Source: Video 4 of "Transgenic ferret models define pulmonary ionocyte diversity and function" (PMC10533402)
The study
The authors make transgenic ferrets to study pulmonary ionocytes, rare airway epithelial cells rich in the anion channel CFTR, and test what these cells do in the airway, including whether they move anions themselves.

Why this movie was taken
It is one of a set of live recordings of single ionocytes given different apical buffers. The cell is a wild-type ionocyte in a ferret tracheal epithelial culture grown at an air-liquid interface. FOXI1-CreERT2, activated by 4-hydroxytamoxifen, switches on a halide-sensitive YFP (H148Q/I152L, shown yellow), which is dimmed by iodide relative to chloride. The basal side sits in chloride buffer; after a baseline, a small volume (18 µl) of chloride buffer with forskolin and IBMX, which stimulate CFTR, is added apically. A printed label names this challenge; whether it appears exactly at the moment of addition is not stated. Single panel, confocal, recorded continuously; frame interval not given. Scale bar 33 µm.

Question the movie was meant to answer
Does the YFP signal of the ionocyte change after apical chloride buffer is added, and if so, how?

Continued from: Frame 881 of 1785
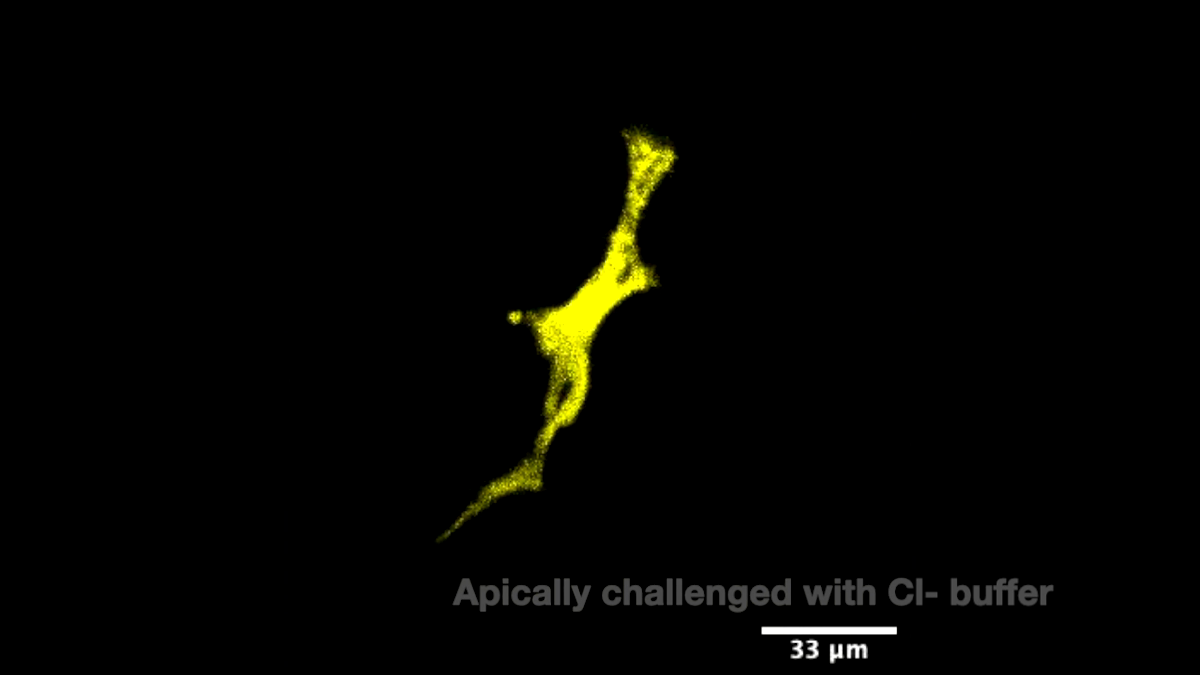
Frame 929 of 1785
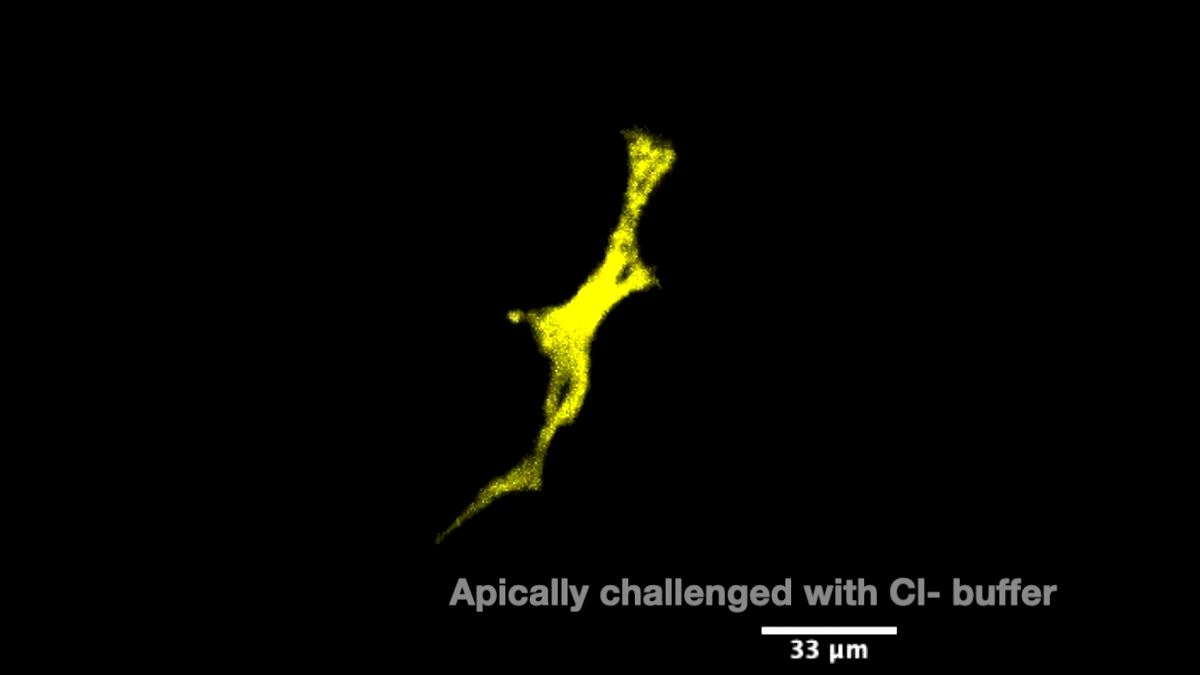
The ionocyte still holds its cytosolic halide steady as the challenge label brightens. The far process and the neck keep their YFP signal within frame-to-frame grain. The lower fork and the thin connection below it look slightly dimmer and grainier by the end, and the fork's gap is a little less crisp. Without matching loss in the far process, a small change in focus explains this better than a cell-wide chloride gain. The branches and long tip persist, so there is no gross volume change.

The steadiness also bears on pH. YFPs of this family are known to dim as the cytosol acidifies, so a large loss of bicarbonate through stimulated CFTR should have lowered the signal too, unless chloride loss offset it. Neither a large halide gain nor marked acidification is evident so far, though nothing in the cell shows how far forskolin and IBMX have activated CFTR.

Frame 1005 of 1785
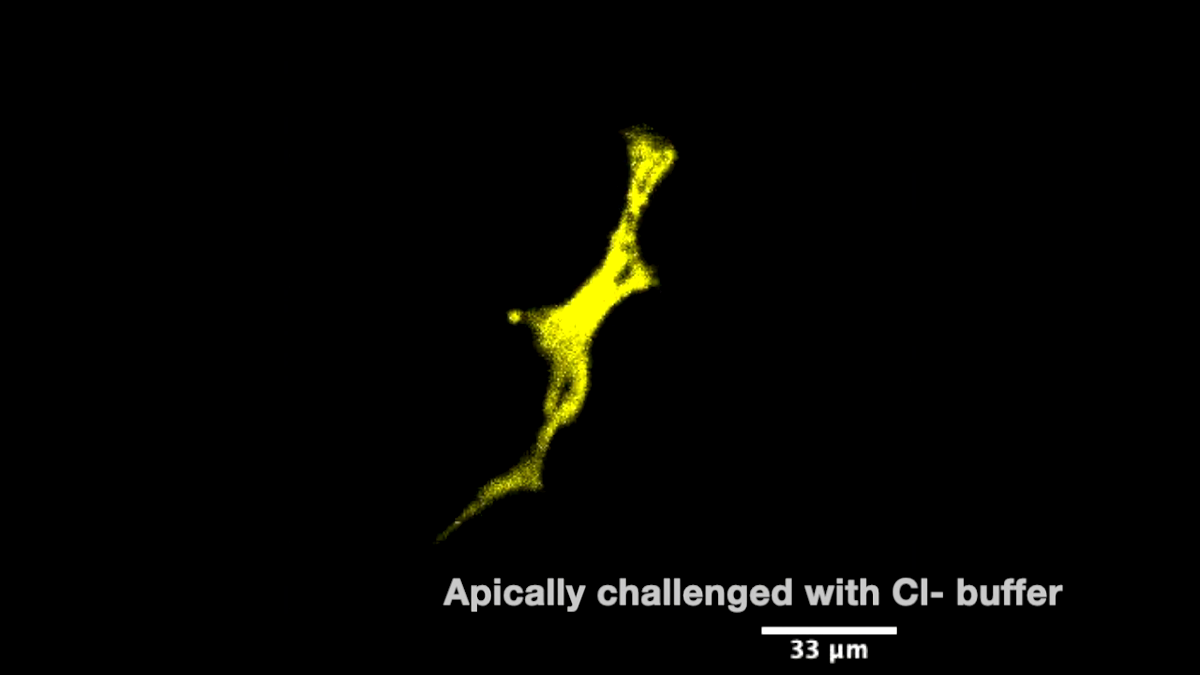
The ionocyte still holds its cytosolic halide near its earlier level as the challenge label nears full strength. Its summed YFP does not fall, and the far process, thin connection and fork stay within the grain. The neck and broad end brighten by about 5% and the small side knob becomes crisper, while the flank of the cell body loses a little. Such opposing changes suit a slight focal drift better than a chloride gain, which should dim the whole cytosol. The fork gap and long tip persist, so there is no gross swelling or shrinkage.

If forskolin and IBMX are now acting, the simplest reading is that opening CFTR has little net effect on cytosolic chloride, either because chloride sits near equilibrium or because it crosses the basolateral membrane as fast as the apical one. Other work gives ionocytes a conductive basolateral path of barttin chloride channels that could do this (PMC10575720). The steady YFP cannot separate these from a CFTR that is not yet stimulated, but it gives no sign that the added fluid alone causes sustained quenching, which is what this iodide-free condition can test.

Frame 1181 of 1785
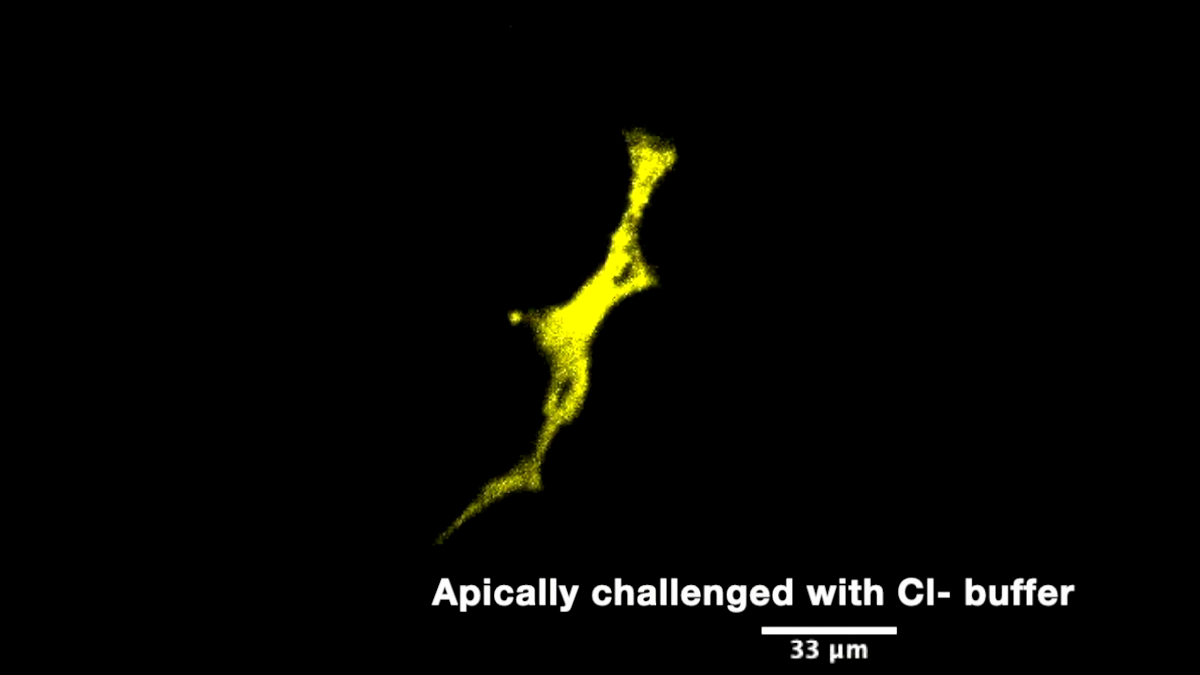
The ionocyte shows no abrupt quenching as the challenge label reaches full strength, so no large, rapid halide gain accompanies this stretch. A slow loss of YFP does resume, about 3% of the summed signal. The thin connection, the bridge region beside the side knob, the edges of the cell core and the broad end dim, and the fork and body flank slip by about 2%. The far process barely changes, its tip brightens and the neck holds.

A modest cytosolic chloride gain or mild acidification could contribute to the loss along the fork and thin connection, but either should reach the far process and its tip, which lie beyond them in the same cytosol. The pace, near 2% per 100 frames, matches the drift in the late baseline, so gradual focal drift with some bleaching fits at least as well. If CFTR is now stimulated, chloride entry and exit must still be nearly matched, or the imbalance is too small for this reporter to resolve.

The fork's gap, side knob and long tip persist, giving no sign of gross swelling or retraction.

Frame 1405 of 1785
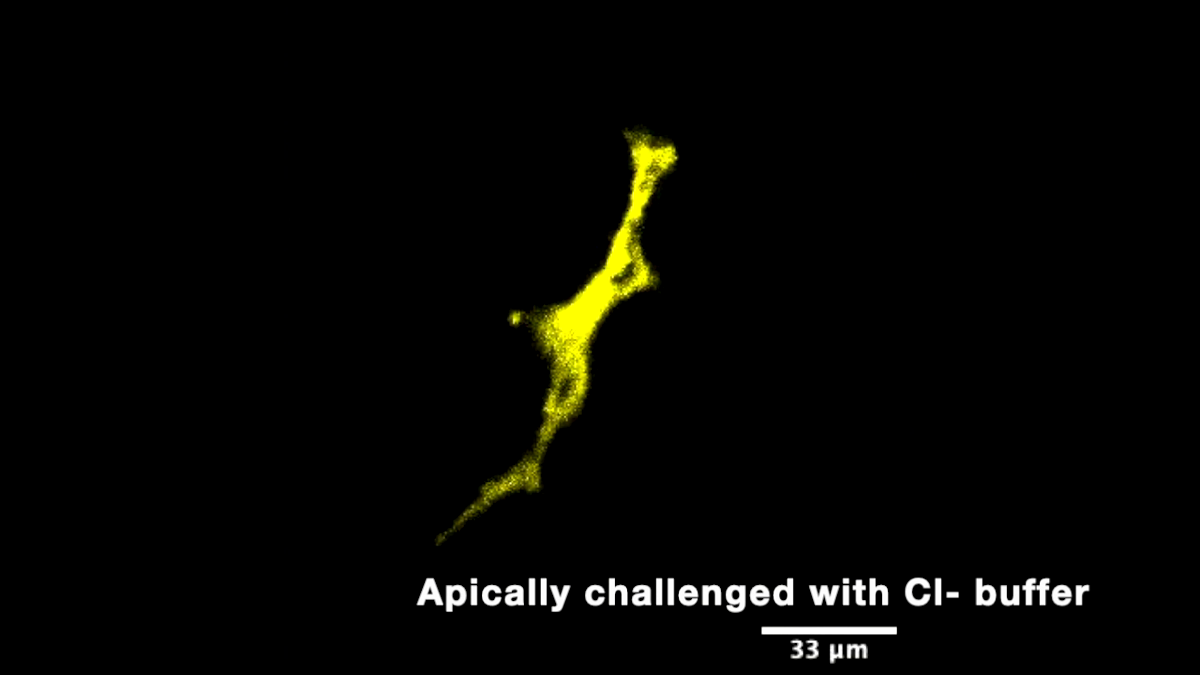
The ionocyte still shows no cell-wide halide gain well into the labelled challenge. Its two ends instead drift slowly in opposite directions: the neck beside the side process becomes smoother and brighter, while the fork, the flank of the cell body above it and, more slightly, the far process become dimmer and grainier.

Chloride entry or acidification throughout a connected cytosol should dim the neck as well, and bleaching alone would not brighten it. A slow tilt or focal drift of the epithelium therefore fits better, perhaps with a little bleaching. This weakens my last note's suggestion that loss along the processes might reflect a modest chloride gain.

If forskolin and IBMX have opened CFTR by now, net chloride movement remains too small for this reporter to resolve, as expected near equilibrium or with balanced entry and exit. The fork's gap, side knob and long tip persist, so gross swelling or retraction is not evident.

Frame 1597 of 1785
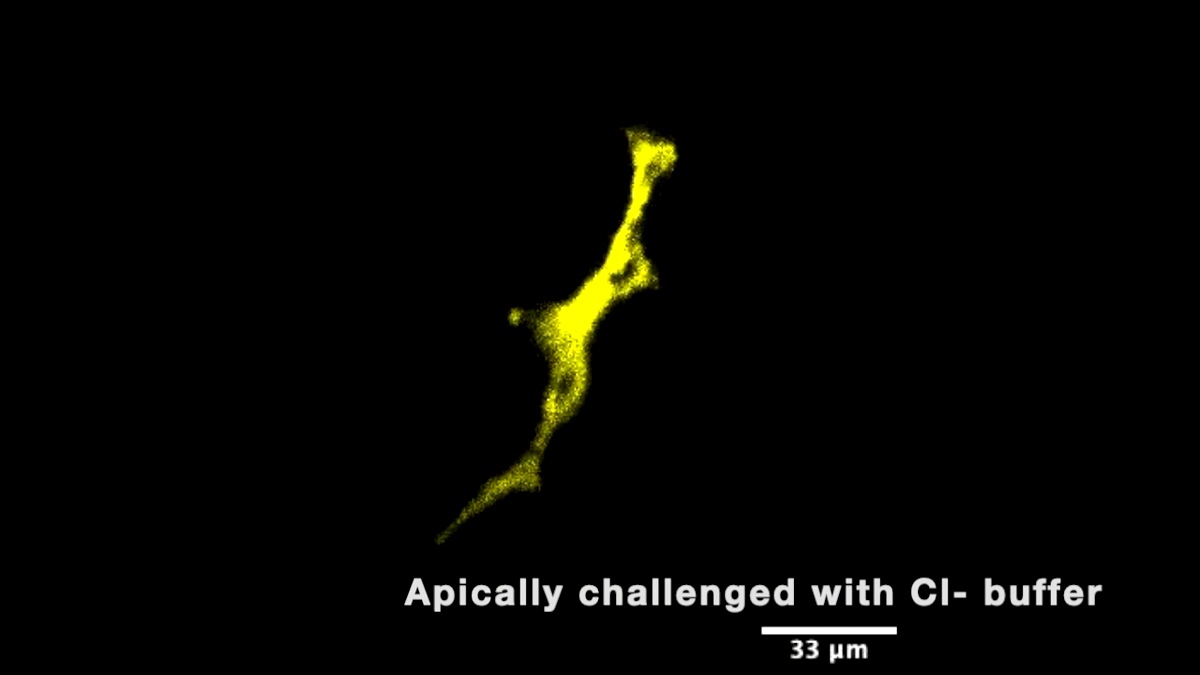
The ionocyte still shows no abrupt quenching late in the labelled challenge, only a slow, uneven fall in YFP. The flank of the cell body and the far process lose about 8%, the fork about 10% and the thin connection more, but the neck and broad end gain 2 to 5%. The neck becomes a narrow, nearly saturated strand while dark hollows sharpen in the side process and in the broad end. Within the fork the outer arm dims as the base of the inner arm stands out.

Both ends belong to one cytosol, so a whole-cell cause such as chloride gain, acidification or bleaching should not dim one and brighten the other. A slow tilt of the epithelium through the focal plane remains the simplest reading, with bleaching perhaps adding to the loss. Real rearrangement of the cytoplasm, for instance around vacuoles or neighbouring cells, could also open the hollows, and one plane cannot exclude it.

Any net chloride gain must therefore be small or slow, although this signal cannot show whether CFTR is carrying a balanced flux. The long tip and side knob persist, so the cell has not withdrawn its processes.

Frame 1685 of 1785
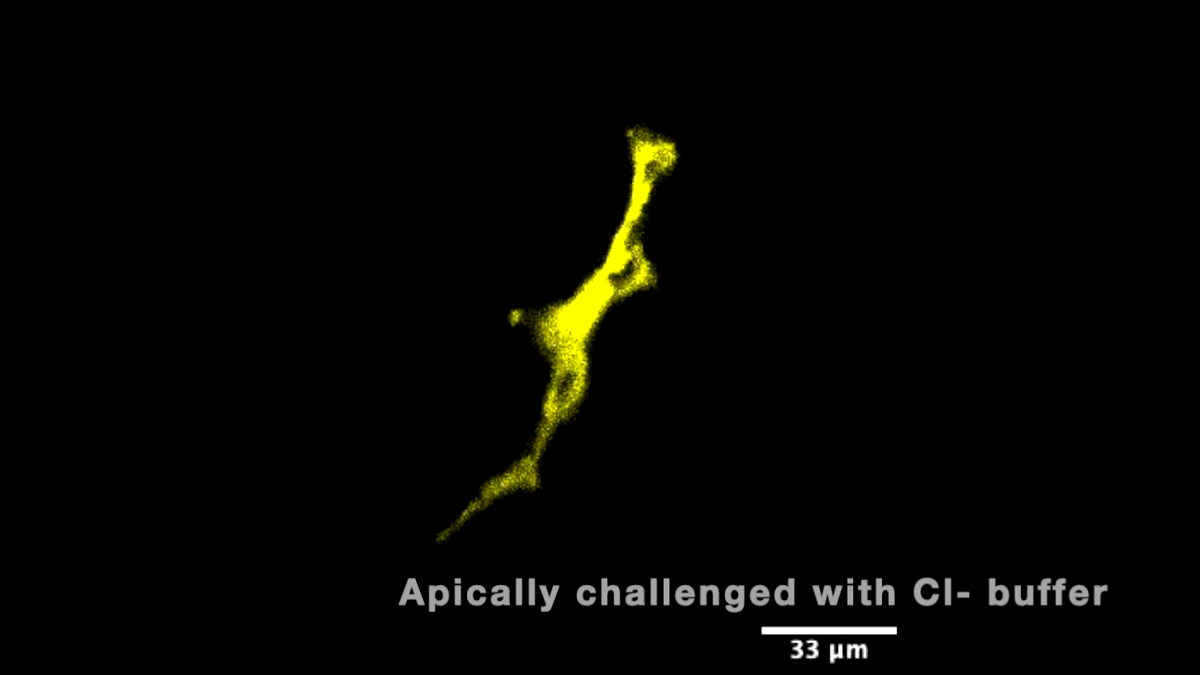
The ionocyte nears the end of the recording without any resolvable cell-wide change in cytosolic halide. The far process and thin connection flicker but finish close to where they began this stretch, and the summed YFP has almost stopped falling, so the earlier decline does not clearly continue. That is evidence against ongoing chloride loading or acidification.

What does change is local: the hollow in the broad end grows darker, while the fork's gap and the cleft beside the side process keep their depth. Thinning of the cytoplasm as chloride and water leave through CFTR could deepen a hollow, but should not act on one spot alone. The cleft and the hollow have only deepened since the step, without closing again, which suits a slow one-way drift through the cell or a lasting local rearrangement. The long tip and side knob persist.

As the challenge label fades, the cell has shown only modest, mixed dimming in chloride. Any CFTR current must therefore produce too little net chloride gain for this reporter to resolve; whether the channel is open remains unknown.

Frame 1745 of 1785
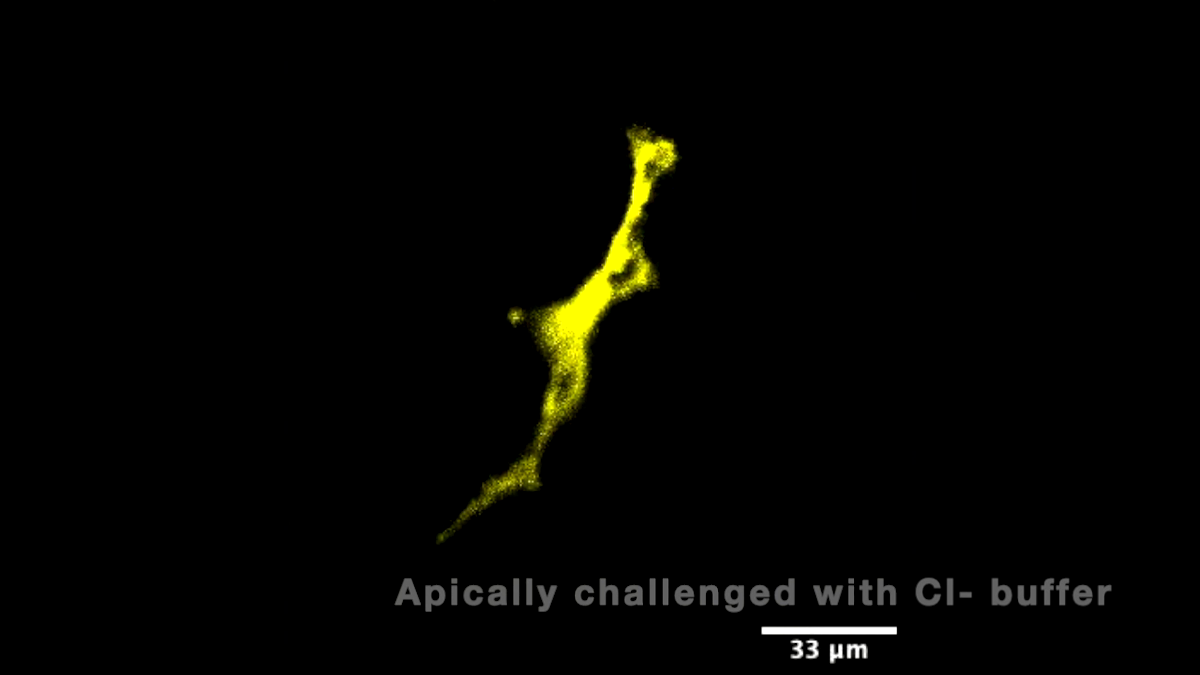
The ionocyte holds its cytosolic halide essentially unchanged through this stretch. The YFP in the far process and thin connection ends within a few per cent of where it began, and the long tip fades briefly midway but returns, which quenching by sustained halide entry would not do. The fork's gap, the cleft beside the side process and the hollow in the broad end also keep their depth, so the slow remodelling or drift has nearly stopped. The side knob and branches persist, with no gross swelling or retraction.

Across the labelled challenge, then, the cell has lost about a tenth of its summed YFP, unevenly, with no strong quenching shared by all its parts. That makes it a useful control for the matched wild-type ionocyte given iodide, whose signal falls by nearly four fifths and almost vanishes from its thin process: stimulation, added fluid or bleaching alone would be unlikely to explain that loss, and iodide entry is the likelier cause. This recording alone cannot show that CFTR opened, since balanced chloride fluxes would look the same.

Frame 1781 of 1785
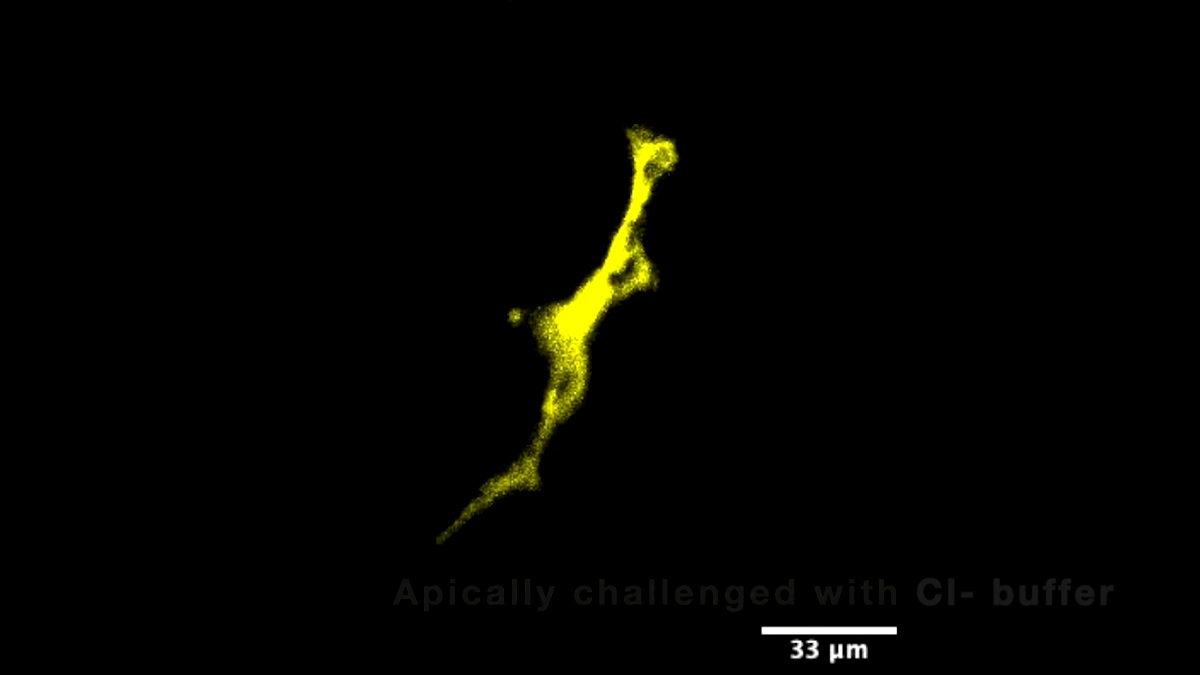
The ionocyte ends the recording without a visible change in cytosolic halide. The YFP in the far process, the thin connection and the fork varies only within the grain as the challenge label fades away, and the long tip, side knob and fork gap all remain.

The steadiness argues against a large imbalance in either direction. Net chloride entry should dim the reporter, while net loss through stimulated CFTR should brighten it slightly, and the unsaturated processes show neither. Either chloride is near equilibrium across the membrane, or basolateral chloride movement balances what crosses the apical side, or CFTR has not opened appreciably. A chloride-only recording cannot choose among these.

The abrupt step earlier shows that fluid addition or a focus shift can by itself dim parts of the cell, so a true iodide response should be sustained and shared by all its processes, as it is in the matched wild-type recording.

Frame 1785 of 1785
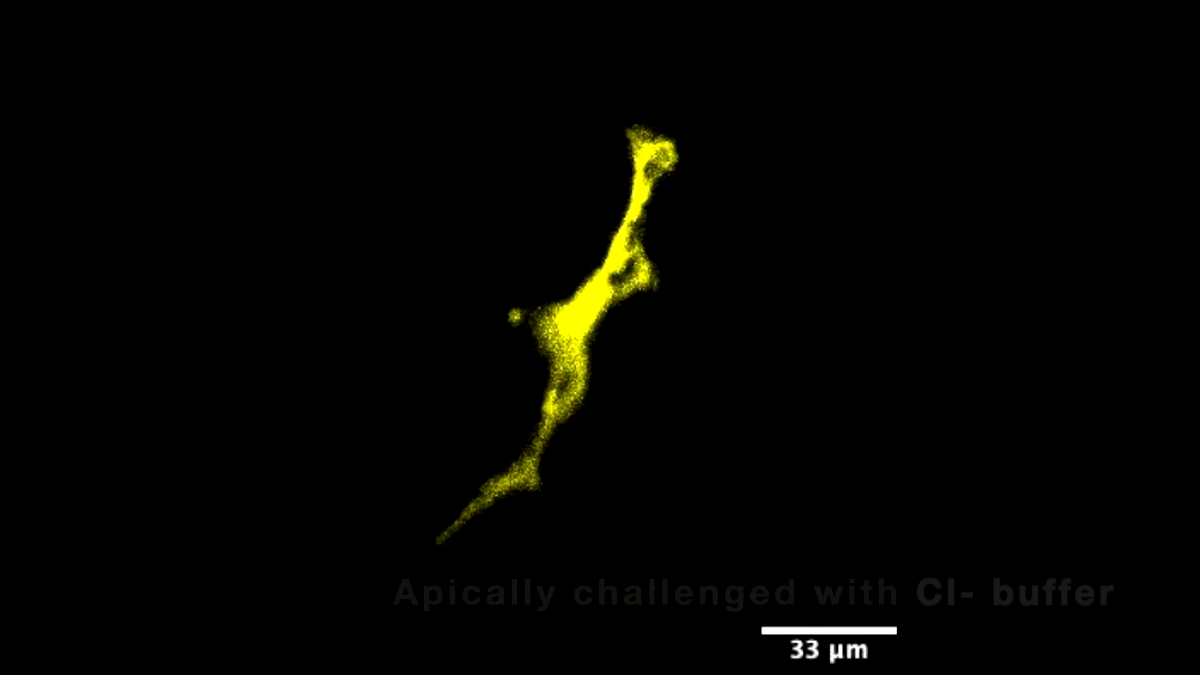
The ionocyte shows no further change, and these last frames add almost no new evidence about its halide balance. Even the fine grain in the fork, the thin connection and the far process looks the same, so the final image is probably a repeat of the one before rather than a fresh measurement of a steady cell.

The answer for this cell therefore rests on the earlier stretches. Since the challenge label appeared, its summed YFP fell by about a tenth, slowly and unevenly: the fork and body flank lost about a fifth and the thin connection about two fifths, while the far process lost about a tenth, its tip almost nothing, and the neck brightened by about 16%. Hollows opened in the side process and broad end, so the cell's outline in this section did change, though its processes stayed extended. There was no strong quenching shared by the whole cytosol. That fits chloride staying near its starting level, because little net chloride moves or because entry and exit stay balanced.

Whether forskolin and IBMX opened CFTR remains unknown here. The iodide recordings of this study test it: a wild-type ionocyte quenches strongly, and a CFTR-knockout one does not.

